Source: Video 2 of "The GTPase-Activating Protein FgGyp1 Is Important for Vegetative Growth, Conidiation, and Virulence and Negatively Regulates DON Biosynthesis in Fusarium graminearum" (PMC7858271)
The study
The authors delete the gene FgGYP1 in the wheat pathogen Fusarium graminearum, a filamentous fungus, and examine the mutant by genetics, infection tests and live-cell imaging. FgGyp1 is the counterpart of yeast Gyp1, a negative regulator of the small GTPase Ypt1 at the Golgi.

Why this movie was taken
It films living hyphae of the FgGYP1 deletion mutant (ΔFggyp1) expressing GFP-FgSnc1. FgSnc1 is a v-SNARE, a membrane protein involved in the fusion of secretory vesicles; GFP (green) shows where it is. A companion movie (Video 1) shows the same marker in the wild type, PH-1. Three stacked panels show the same field: top, overlay of green and transmitted light (labelled All); middle, green channel alone (FITC); bottom, transmitted light alone (TD). The printed clock runs from 0 to about 1 min 56 s; the frame interval is not stated. Scale bar 10 µm.

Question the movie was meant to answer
Where is GFP-FgSnc1 found in hyphae lacking FgGyp1, and does its distribution change over time?

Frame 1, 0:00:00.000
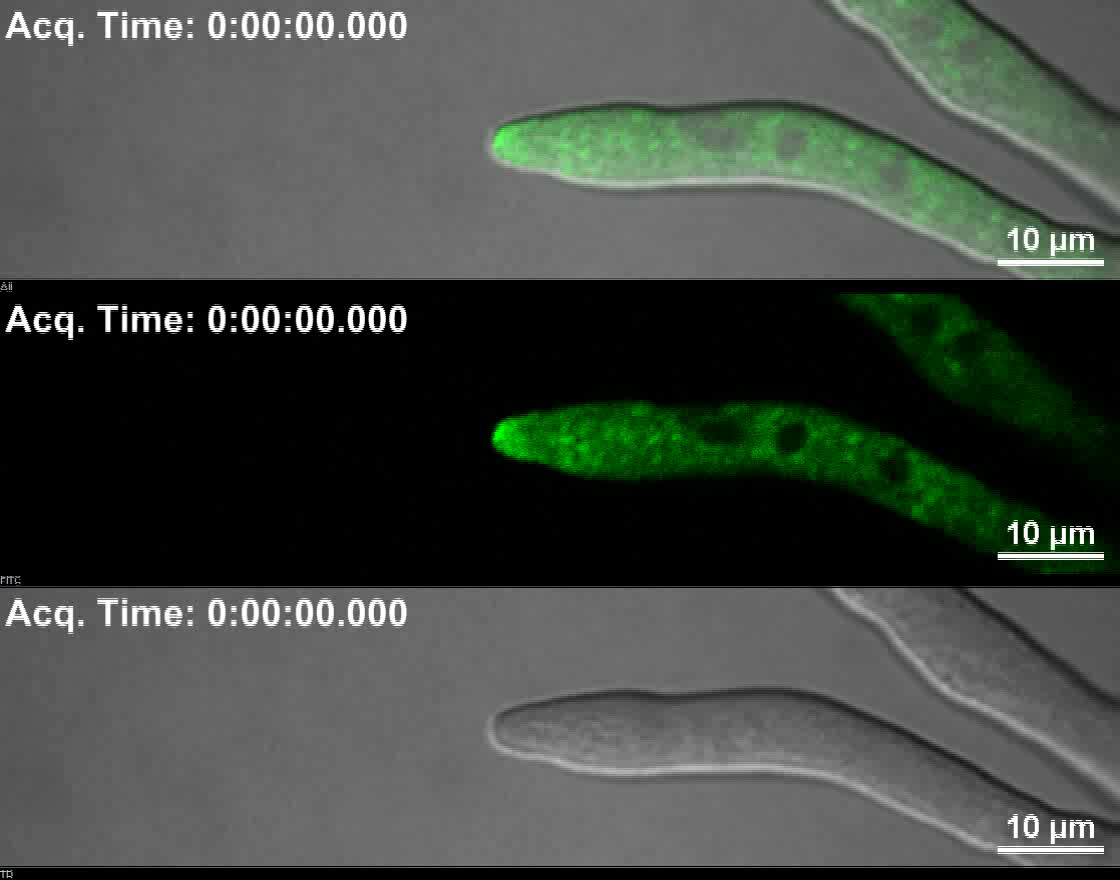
A fungal hypha extends only at its tip, where secretory vesicles made at the Golgi deliver membrane and wall-building enzymes. FgSnc1 rides in those vesicles as the v-SNARE that pairs with plasma-membrane SNAREs to drive fusion. In yeast and other fungi, Snc1 is then retrieved by endocytosis and returned through endosomes and the Golgi for another round, so its steady-state position reports the balance of export and recycling. Ypt1 controls traffic at the Golgi, and Gyp1 switches it off by speeding GTP hydrolysis. Without FgGyp1, FgYpt1 should stay active too long, and the movie asks whether FgSnc1 still reaches and holds its place at the tip.

At the start, this mutant hypha still delivers FgSnc1 to its tip: GFP is brightest in a small cap at the tapered apex. Much of the marker, though, sits behind it in scattered puncta and a cytoplasmic haze, with no continuous bright line along the flanking plasma membrane. The puncta are probably Golgi, endosomes or vesicle clusters; no second marker identifies them. Round compartments 2–3 µm wide exclude FgSnc1 and are probably nuclei, although vacuoles are possible. Whether this internal pool is excessive needs the wild-type movie.

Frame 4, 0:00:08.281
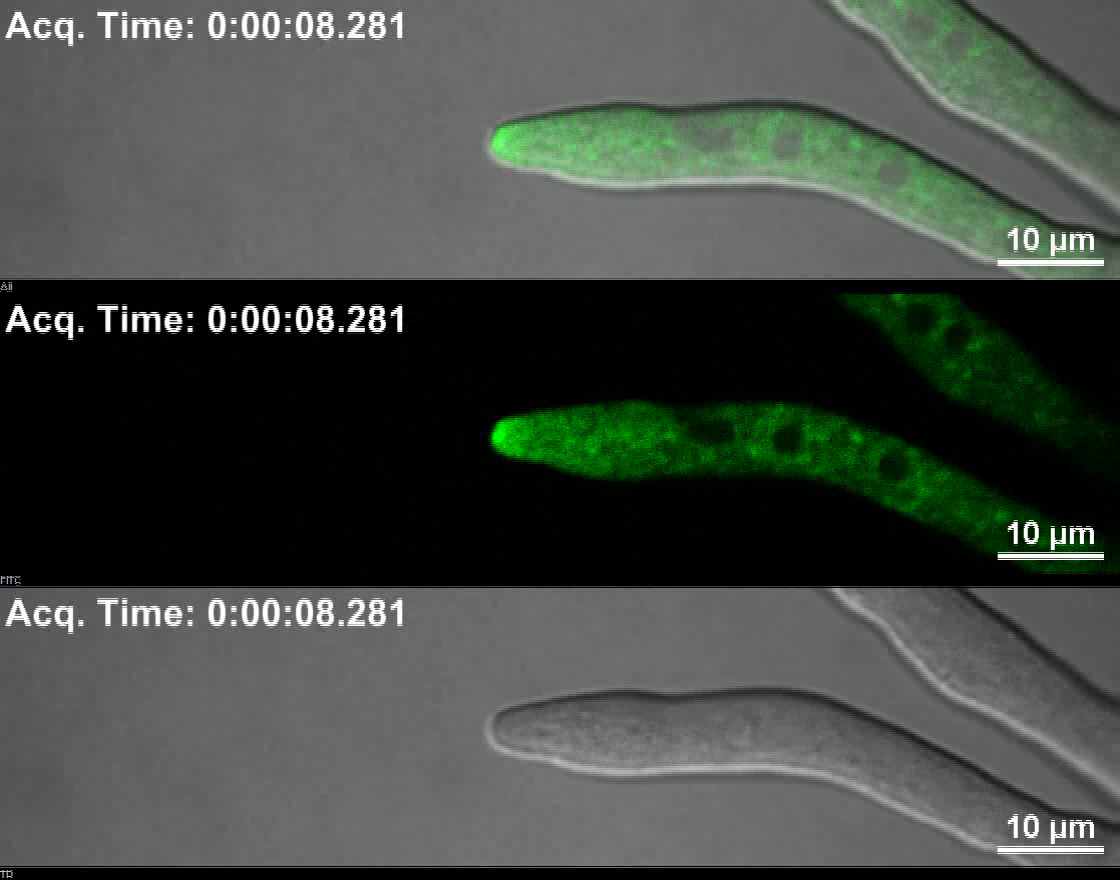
The mutant hypha keeps its apical store of FgSnc1 and extends slowly beneath it: the tip advances by nearly 0.2 µm in 8 s. The cap stays the brightest site, so polarity holds without FgGyp1. Delivery and retrieval are probably close to balanced there, although a slowly exchanging pool would look the same.

In the subapical cytoplasm, many puncta present at the start cannot be matched 4 s later, but not all are lost. A bright punctum near the flank, between the two rearmost excluded compartments, is there in all three acquisitions, creeping about 0.4 µm away from the tip. In other filamentous fungi, early endosomes travel long distances along microtubules (PMC4148197), so the lost puncta may be mobile endosomes or vesicles, while the persistent one suits a slower Golgi element or tethered endosome. Drift out of the optical section could also explain losses; the opening images are coarsely compressed, so fine grain cannot be compared between them.

The foremost compartment that excludes FgSnc1 shifts about 1 µm toward the tip, whereas the two behind it barely move. Its shape also changes, so this could be migration or deformation. Their spacing along the hyphae fits nuclei, without proving it.

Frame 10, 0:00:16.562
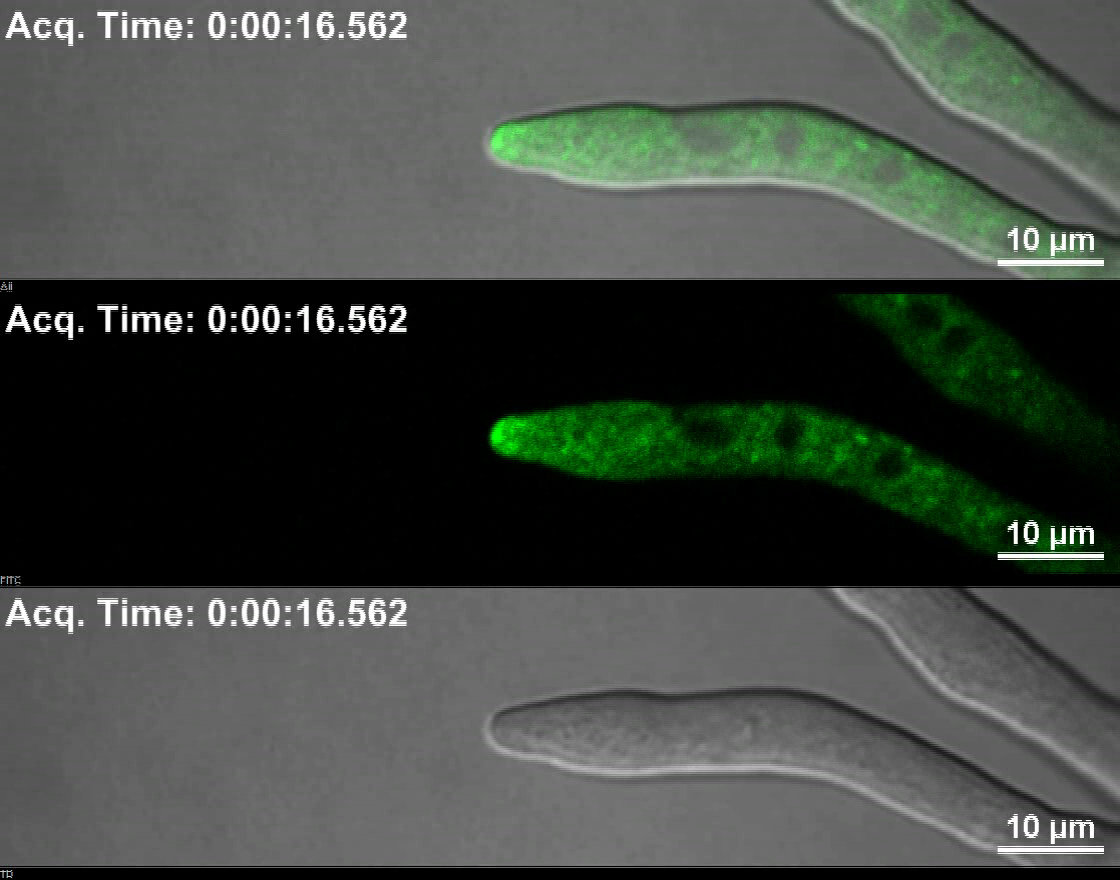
The mutant hypha holds FgSnc1 at its apex for another 8 s. The cap remains the brightest site, varying only slightly, and has advanced with the tip by about 0.2 µm since the start. Loss of FgGyp1 therefore doesn't prevent polarized accumulation on this timescale, though a steady cap cannot show how fast its vesicles turn over.

Behind it, FgSnc1 still occupies many small puncta and a haze, with no bright line along the flanks. The puncta change only partly between acquisitions: the bright one near the flank, between the two rearmost excluded compartments, is still present after about 17 s, about 1 µm farther from the tip than at the start. So the pool includes slow bodies. With about 4 s between images, a carrier moving at 2 µm/s would travel 8 µm, so fast endosomes could not be matched and no direction of their transport can be read.

The foremost excluded compartment broadens into an oval and the next narrows, while both nearly hold position. Soft nuclei or vacuoles could deform like this, but a slight focus change could produce the same effect, so their identity remains open.

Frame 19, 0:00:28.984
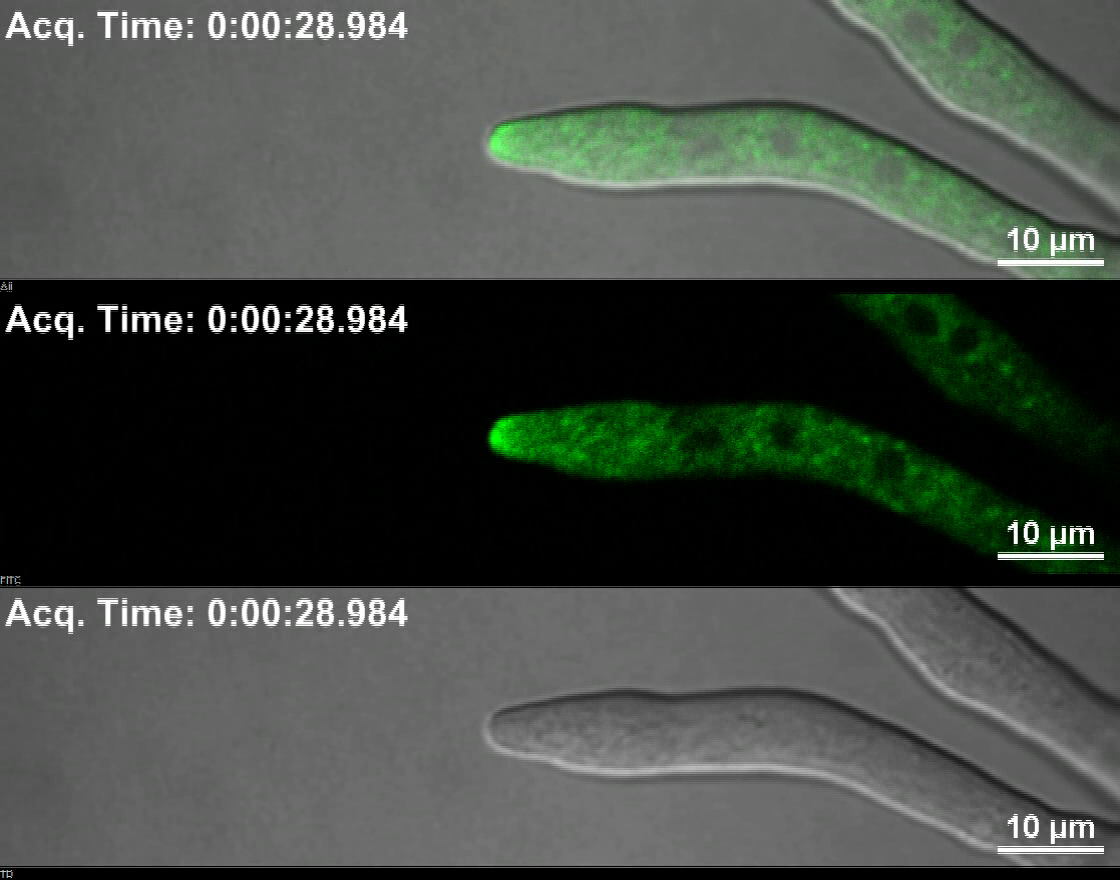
The mutant hypha keeps concentrating FgSnc1 at its apex through another 12 s, and the internal pool persists too. The cap hugs the tip membrane and outshines everything behind it, while the flanks gain no continuous line. The tip has advanced about 0.35 µm since the start, roughly 0.7 µm/min, with the flanks fixed, so the cap sits on an actively but slowly extending tip.

Subapical puncta turn over gradually, with no visible build-up into larger bodies. Some arrangement carries over from one acquisition to the next, and the flank punctum between the two rearmost excluded compartments is still distinct after 29 s. Any excess of FgYpt1 activity is therefore not visibly enlarging the FgSnc1 carriers on this timescale.

The excluded compartments change independently. The foremost loses contrast after staying oval for several seconds, whereas the neighbouring hypha's pair becomes rounder and more clearly separated. Opposite changes make a uniform focus shift a poor sole explanation; individual organelles are probably moving through the optical section or deforming. Either nuclei or vacuoles could do this.

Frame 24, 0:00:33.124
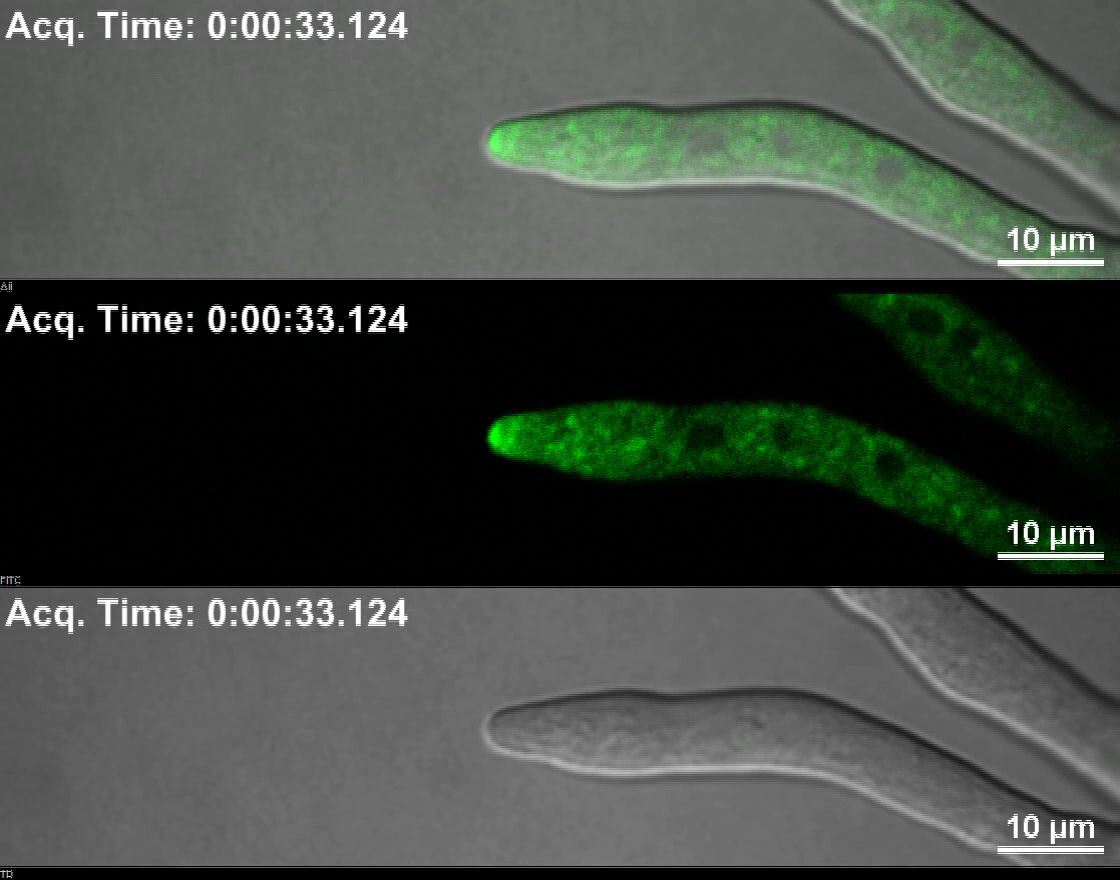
The mutant hypha keeps its apical FgSnc1 cap, while the pool behind it looks more clumped in this single new acquisition, about 4 s later. Just behind the taper, distinct bright spots and short patches, many near 1 µm across, now stand out from a weaker haze. Carriers may have clustered, or Golgi or endosomal membranes may have entered the optical section. The transmitted-light texture there also sharpens slightly, so a small focus change could contribute. One image cannot establish that FgSnc1 carriers are growing.

The foremost excluded compartment regains its size and contrast, so its earlier fading was reversible, as expected for an organelle shifting through the section. The rearmost one also sharpens, while the middle one and the neighbouring hypha's pair fade. The flanks still lack a continuous line of FgSnc1. The tip continues its slow extension, now 0.4 µm beyond its starting point.

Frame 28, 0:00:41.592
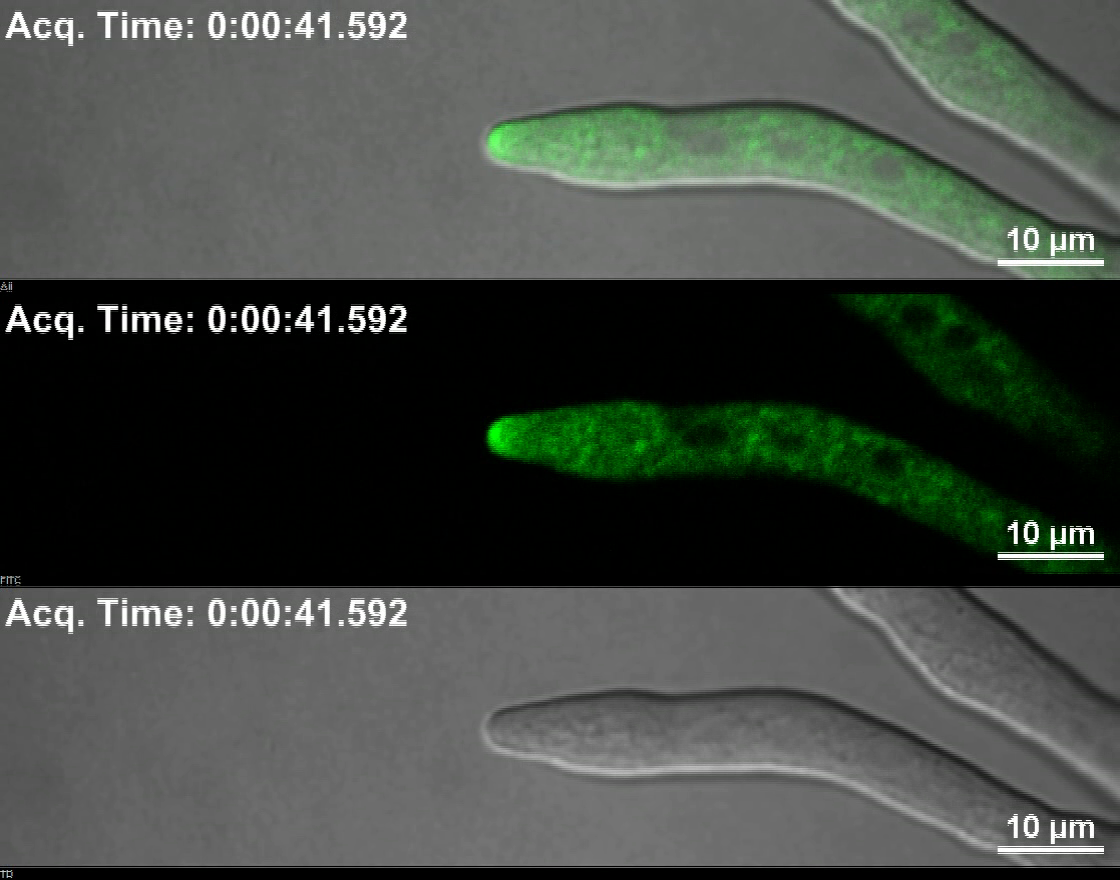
The mutant hypha keeps FgSnc1 at its apex, while the clumping behind the tip proves mostly short-lived. Some bright, roughly 1 µm spots are still present about 4 s later, but after another 4 s many have given way to finer grains and haze. This weakens the idea that FgSnc1 carriers were steadily enlarging. Clusters may have dispersed, or Golgi or endosomal membranes may have left the optical section. Two spots stand out by remaining: one at the rear of the swollen region, and one just behind the foremost excluded compartment that keeps its site through all three acquisitions and brightens. A slow Golgi element or tethered endosome would suit either.

The cap briefly grades into signal in the taper, then stands out again as a compact apical crescent. That could reflect vesicles arriving and fusing, but the change is small and net vesicle flow cannot be read from it. The tip has now extended about 0.5 µm since the start.

The middle excluded compartment broadens while the rearmost loses contrast, and the neighbouring hypha's pair sharpens again. These reversible changes fit organelles shifting through the section, without distinguishing nuclei from vacuoles.

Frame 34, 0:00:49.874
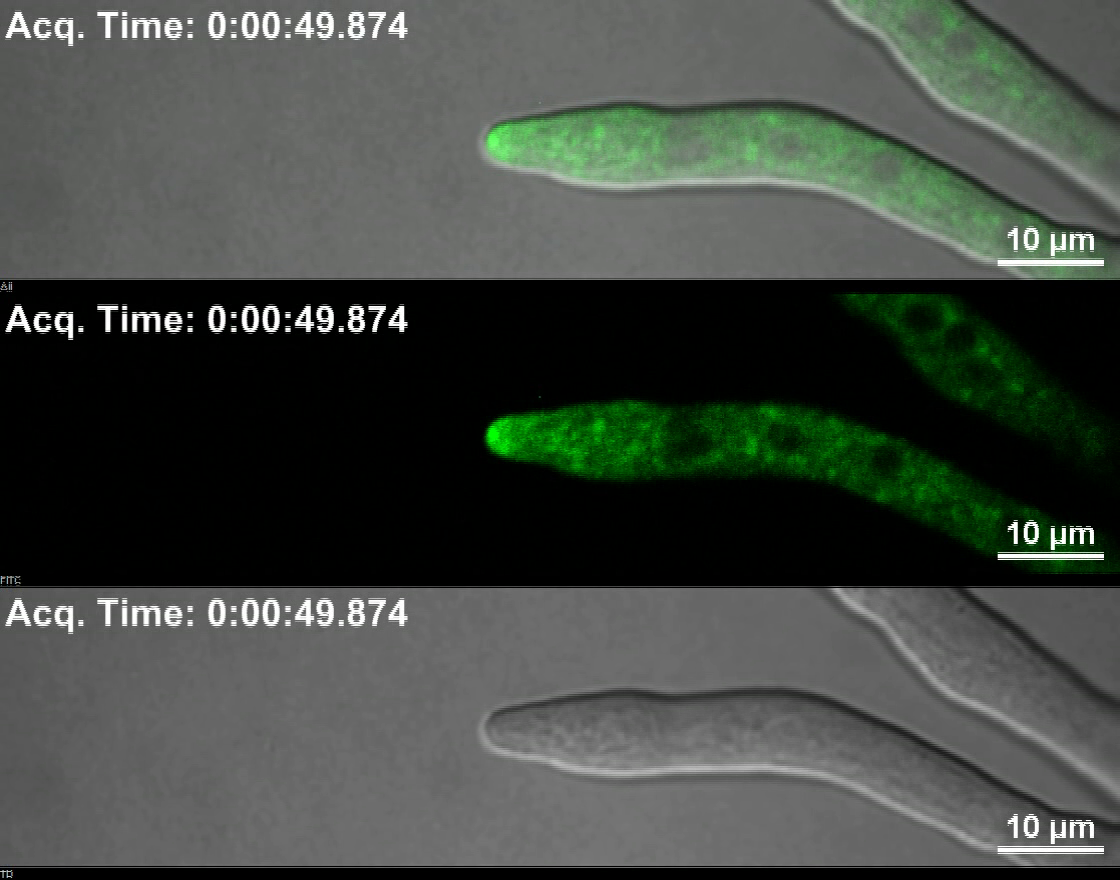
The mutant hypha again shows FgSnc1 in distinct puncta behind its tip, so the pool drifts toward neither a clumped nor a fine-grained state. One bright spot is carried over at the rear of the swollen region at 45.7 s, and more stand out in the taper and swollen region by 49.9 s. Recurrence within seconds fits Golgi or endosomal membranes moving in and out of the optical section, or clustering transiently, better than a progressive block in traffic. The punctum just behind the foremost excluded compartment still holds its site, so a slow component lasts through these changes. The apical cap persists but merges more gradually into the taper; whether arriving vesicles cause this is a guess. The tip gains another 0.14 µm or so, keeping pace with its earlier extension.

The foremost excluded compartment broadens and its front edge reaches 1–2 µm closer to the tip; its centre now lies about 3 µm ahead of where it began. A nucleus moving forward or a deforming vacuole could do this, as could another part of the organelle entering focus. The middle compartment and the neighbouring hypha's pair become more sharply defined, and a third, fainter excluded area appears behind that pair.

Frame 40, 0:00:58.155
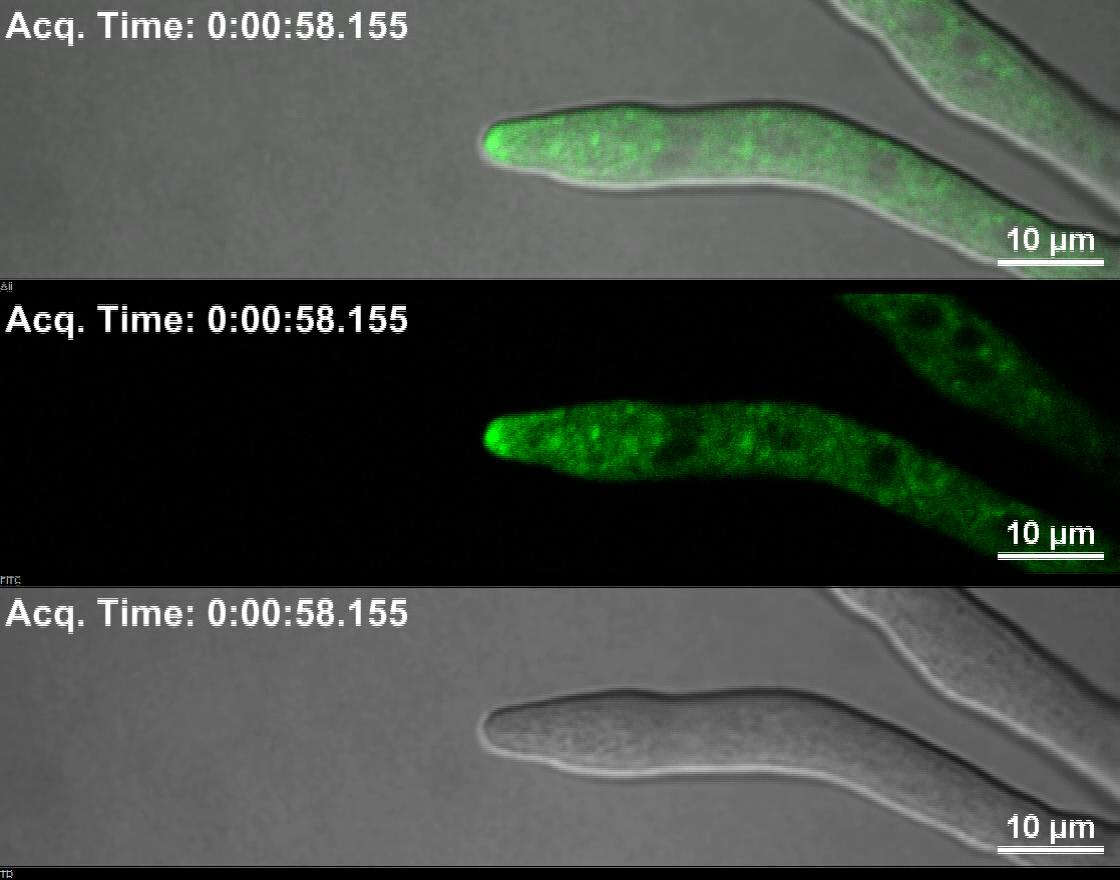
The mutant hypha still holds FgSnc1 at its apex, and more of the internal pool proves slow. A bright punctum in the swollen region behind the taper stays within about 0.8 µm of its site in all three acquisitions over 8 s. The one between the foremost and middle excluded compartments has kept nearly its place since the clumping at 33 s, about 25 s in all. If each is one body, a slow or tethered Golgi element or endosome fits better than a motor-driven carrier; replacement by similar bodies remains possible. Only part of the population need be fast.

The foremost excluded compartment lies within a dim zone across most of the hypha at 54.0 s, then appears as a smaller oval near one flank by 58.2 s, its centre nearly 1 µm closer to the tip. Forward movement, deformation or a change in optical section could explain this. In the neighbouring hypha, the rear compartment of the pair shifts slightly under 1 µm farther back. The tip has extended 0.8 µm since the start, a steady rate near 0.8 µm/min, so the cap is being carried forward on growing wall.

